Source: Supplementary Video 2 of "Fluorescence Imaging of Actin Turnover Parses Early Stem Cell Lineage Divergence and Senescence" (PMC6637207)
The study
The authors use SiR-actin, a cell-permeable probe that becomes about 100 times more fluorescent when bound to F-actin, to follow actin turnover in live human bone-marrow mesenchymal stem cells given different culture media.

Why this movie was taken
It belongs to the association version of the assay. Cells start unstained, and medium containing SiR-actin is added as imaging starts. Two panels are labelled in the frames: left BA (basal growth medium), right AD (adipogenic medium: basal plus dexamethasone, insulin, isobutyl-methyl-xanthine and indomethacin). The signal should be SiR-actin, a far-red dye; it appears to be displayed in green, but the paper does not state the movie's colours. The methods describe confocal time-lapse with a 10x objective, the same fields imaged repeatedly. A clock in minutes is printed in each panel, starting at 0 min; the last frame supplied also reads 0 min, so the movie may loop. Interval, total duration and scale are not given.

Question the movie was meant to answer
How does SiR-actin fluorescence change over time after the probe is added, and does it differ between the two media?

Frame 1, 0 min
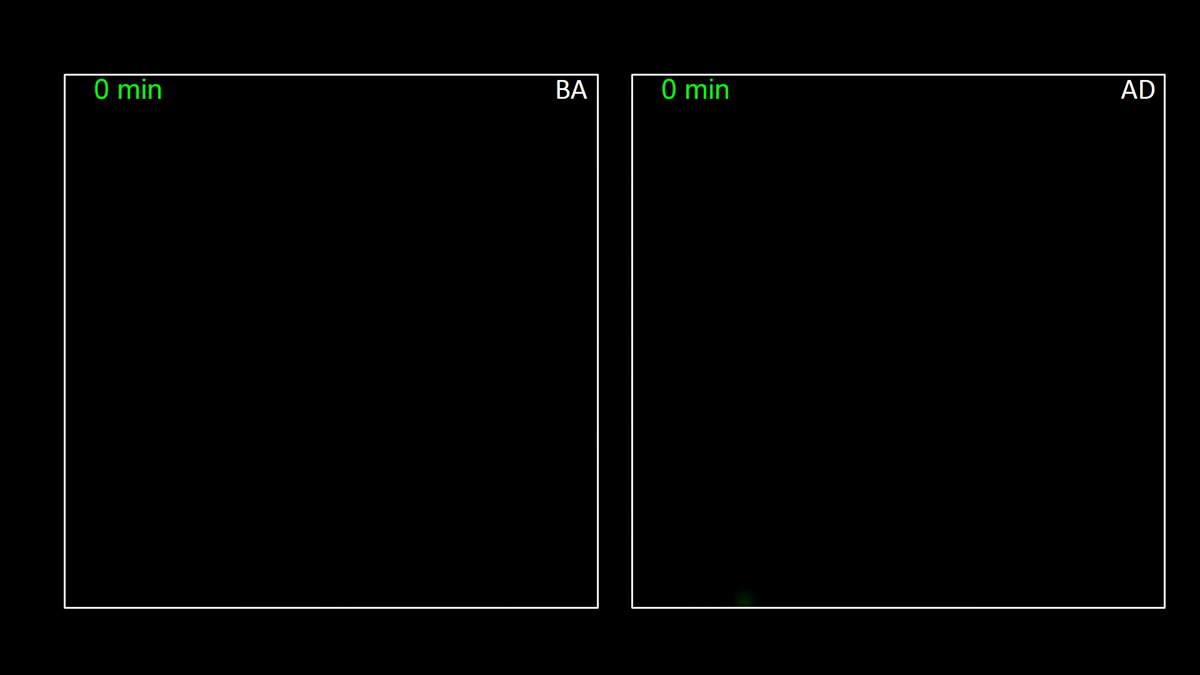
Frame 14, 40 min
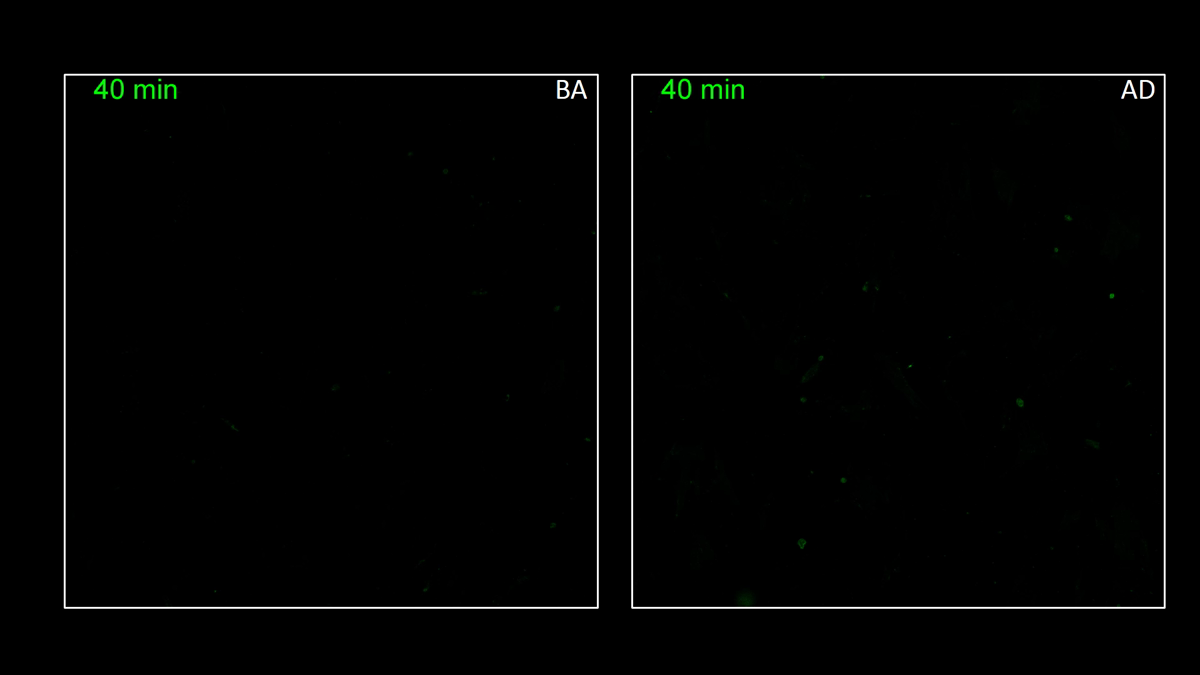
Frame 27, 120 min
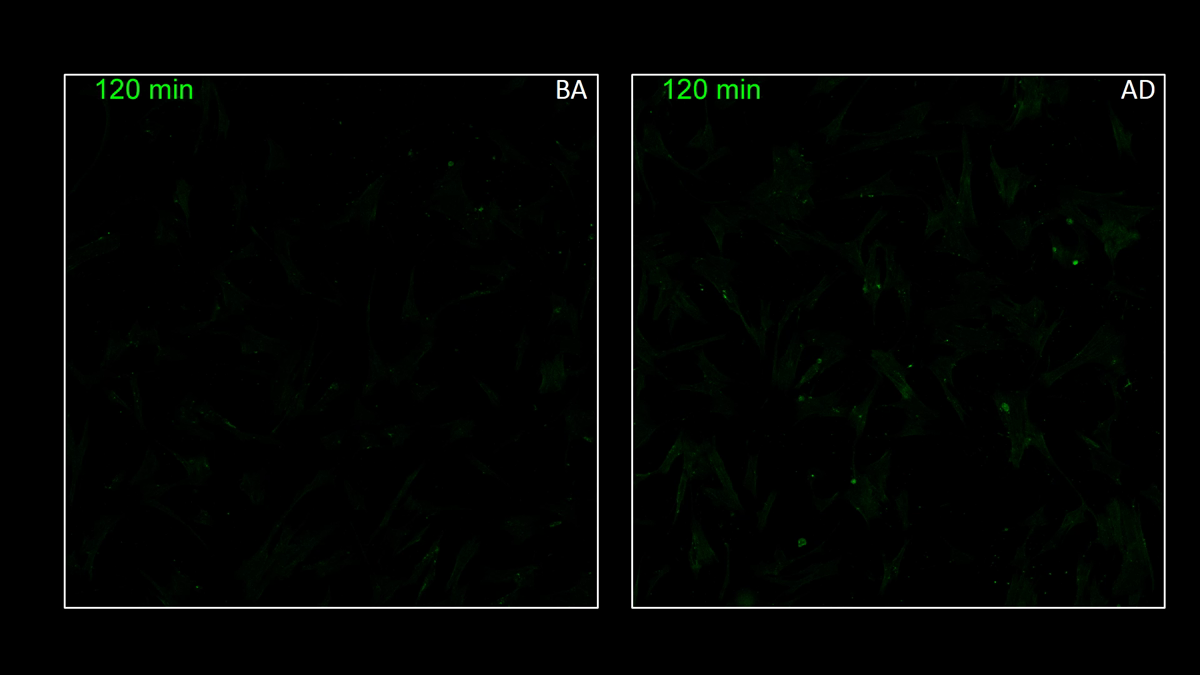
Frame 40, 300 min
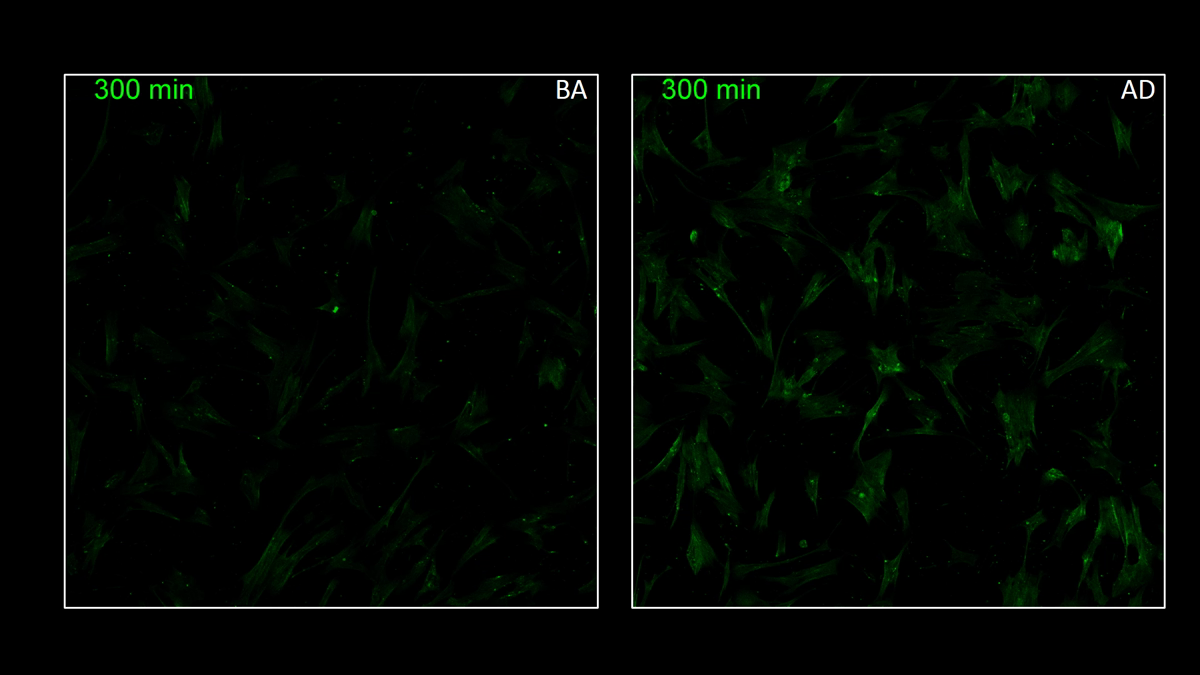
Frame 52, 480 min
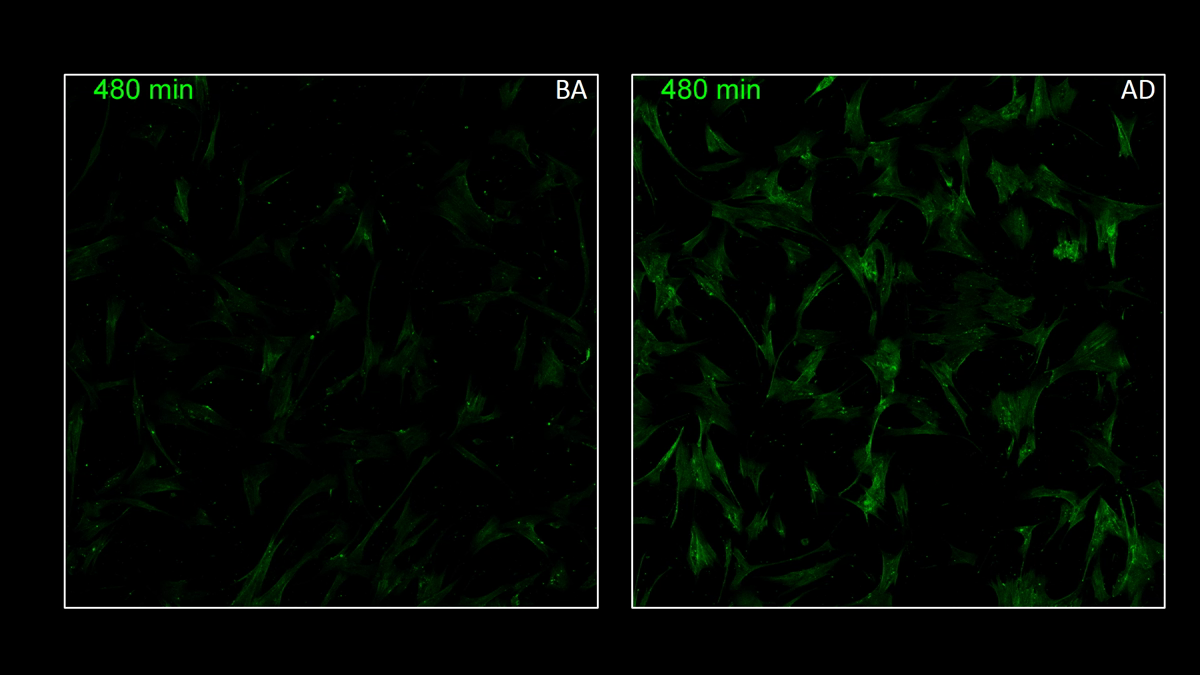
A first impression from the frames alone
Three separate bright bodies draw together into one cell, which becomes a compact, rough, persistently bright cell. Seen: two bodies are present at 20 min and a third by 40 min. The third shifts toward the others between 40 and 60 min; by 120 to 180 min a faint cell is visible around them; by 240 to 300 min they lie close together in a small rough-edged cell that stays among the brightest to 780 min. Established: stromal cells can engulf apoptotic debris, and retrograde actin flow carries surface-bound particles inward. Inference: the cell may be gathering or engulfing labelled debris, so probe could enter it as cargo and not by ordinary diffusion and binding. A single blebbing or shrinking cell that pulls its own bright spots together would look similar.

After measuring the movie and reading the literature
Bright debris-like bodies gather on one stem cell
Three small bodies that took up an actin dye early, one of which drifted in from elsewhere, ended up on one already-present stem cell that later became compact and bright; early bodies sit on cells more often than chance, but the movie cannot show whether any was swallowed or whether they made the cell bright.

No depth, membrane or death marker is available, so whether the cell swallowed anything cannot be tested here. What can be tested is whether three early-staining bodies end on one cell. They do, once: 1 site in 1 movie.

The wording that all three draw together is only partly right. Body B never moves. Body C is absent at 20 min, appears 71 px from B at 40 min and reaches the cell edge by 60 min, covering 36 px in one 10-min step while A and B stay still. That suggests a loose body drifting and landing (inference). Body A waits an hour, then moves about 27 px into the cell by 420 min. Interior drift is negligible. A faint cell lies under B before C lands. The mass is lumpy from about 360 min, is the brightest patch at 480, 660 and 780 min by a small margin, and becomes compact mainly after 600 min. C's remote origin rules against three blebs of one cell.

Across the field, early spots lie on cells more than chance predicts: 14 of 18 in adipogenic medium (chance 6.4, p=0.0005) and 9 of 18 in basal (chance 4.7, p=0.037) by the 120-min cell outline. This does not prove collection. In adipogenic medium 11 of 18 were already on cells at 60 min, the number does not rise from 120 to 240 min, and some spots may belong to the cells. Of three free bodies that a cell then met, two were carried and one basal body was not. One body that no cell touched stayed put for over 12 h and dimmed.

Several measurements go against engulfment. B and C never travel inward, and puncta at body sites are no more frequent than elsewhere in cells. Debris is not needed for the brightness: the bodies held about 6,000 units against 63,611 in the surrounding box at the end, and that box rose 6.6-fold while the field rose 14-fold. In Video 1 a basal cell becomes compact, rough and bright with no gathered bodies seen.

The parts of the paper read do not describe these bodies; it averages whole fields. Marrow stromal cells are known to take up dead cells, and astrocytes have been filmed gathering several corpses. The best reading is an ordinary case of bodies attached to a stromal cell, with engulfment possible but unproven. A z-stack with membrane and annexin V dyes would decide it.

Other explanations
1. A is a small live or dying cell that approaches and overlies the target without uptake: about 0.25. For: it opens into a ring about 14 px wide at 240 min. Against: compact and static for an hour.
2. One cell retracting or blebbing with its own bright spots: about 0.1 for all three bodies. Against: C was remote and moved 36 px in 10 min. As the cause of the compact bright look it stays open: 1 pre-stained BA cell in Video 1, (446,261), becomes compact, rough and bright with no gathered bodies seen.
3. Debris settling by chance on or beside a cell that then moves: cannot be excluded for B and C. Across the field, chance overlap alone is disfavoured (AD p=0.0005, BA p=0.037), but spots belonging to the cells are not.
4. Chance grouping of three: 6 of 18 AD bodies have two others within 50 px, random mean 1.5, p=0.04; BA 3 of 18, p=0.31. This includes the chosen trio, so it is not independent support.
5. Imaging artefact (drift, clipping, splice): below 0.05. Compression blocks at 40-60 min blur the faint cell outline.
6. Later puncta are ordinary dye or actin dots: favoured by the null count.

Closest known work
Nearest: PMC10349065 (opened): mouse and human bone-marrow stromal cells take up dead neutrophils, by flow cytometry, confocal video and z-stack. Same: cell type, uptake of dead cells. Differs: supplied labelled targets, no SiR-actin.
PMC3312890 (opened): time-lapse of astrocytes adhering to several dead cells, gathering them to the cell body and engulfing them. Same: several bodies collected by one non-professional phagocyte. Differs: cell type, injury, internalisation proven.
PMC9537123 (opened): Muse cells, MSCs and neural stem cells phagocytose added fragments of differentiated cells; a Muse-cell movie shows large fragments becoming smaller. Differs: added fragments, two-colour proof.
PMC7693753 (opened): SiR-actin imaging of trabecular meshwork cells engulfing actin-rich vesicles. Differs: cell type, small vesicles.
PMC7262594, PMC11390485, PMC5712531: search results only, not opened.
Left as new: only that, in this SiR-actin association movie, spontaneous early-labelled bodies lie on and are sometimes carried by MSCs in both media; no new mechanism.

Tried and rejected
Puncta counts around eight body sites against 400 random in-cell positions: no excess, so break-up after uptake is not claimed.
First on-cell count misclassed the free reference body at 120 min because the body itself counted as footprint; replaced by an annulus measure that classed both AD reference bodies correctly. BA had no such reference bodies. In a check, BA overlap fell to chance by the 360-min footprint (6 of 18, p=0.23) and AD to 12 of 18 (p=0.0035); bodies were held at their 60-min positions, so cell movement alone may do this. BA by the 60-min footprint is also not significant (3 of 18, p=0.09). Different detection thresholds were used in AD and BA, so the two media are not compared.
Whole-panel phase correlation was dominated by the printed box; redone inside it.
First body detector picked up the border; redone. Nearest-neighbour tracks of A and C coincide from 540 min, so positions after 420 min are not used. The sites followed by eye were chosen by brightness and not scored blind.
Brightness caused by the bodies: not supported.
Video 1 as a repeat: pre-stained cells hide arriving bodies. It shows a fixed free body at (707,508) and a body riding on a cell at (671,467).

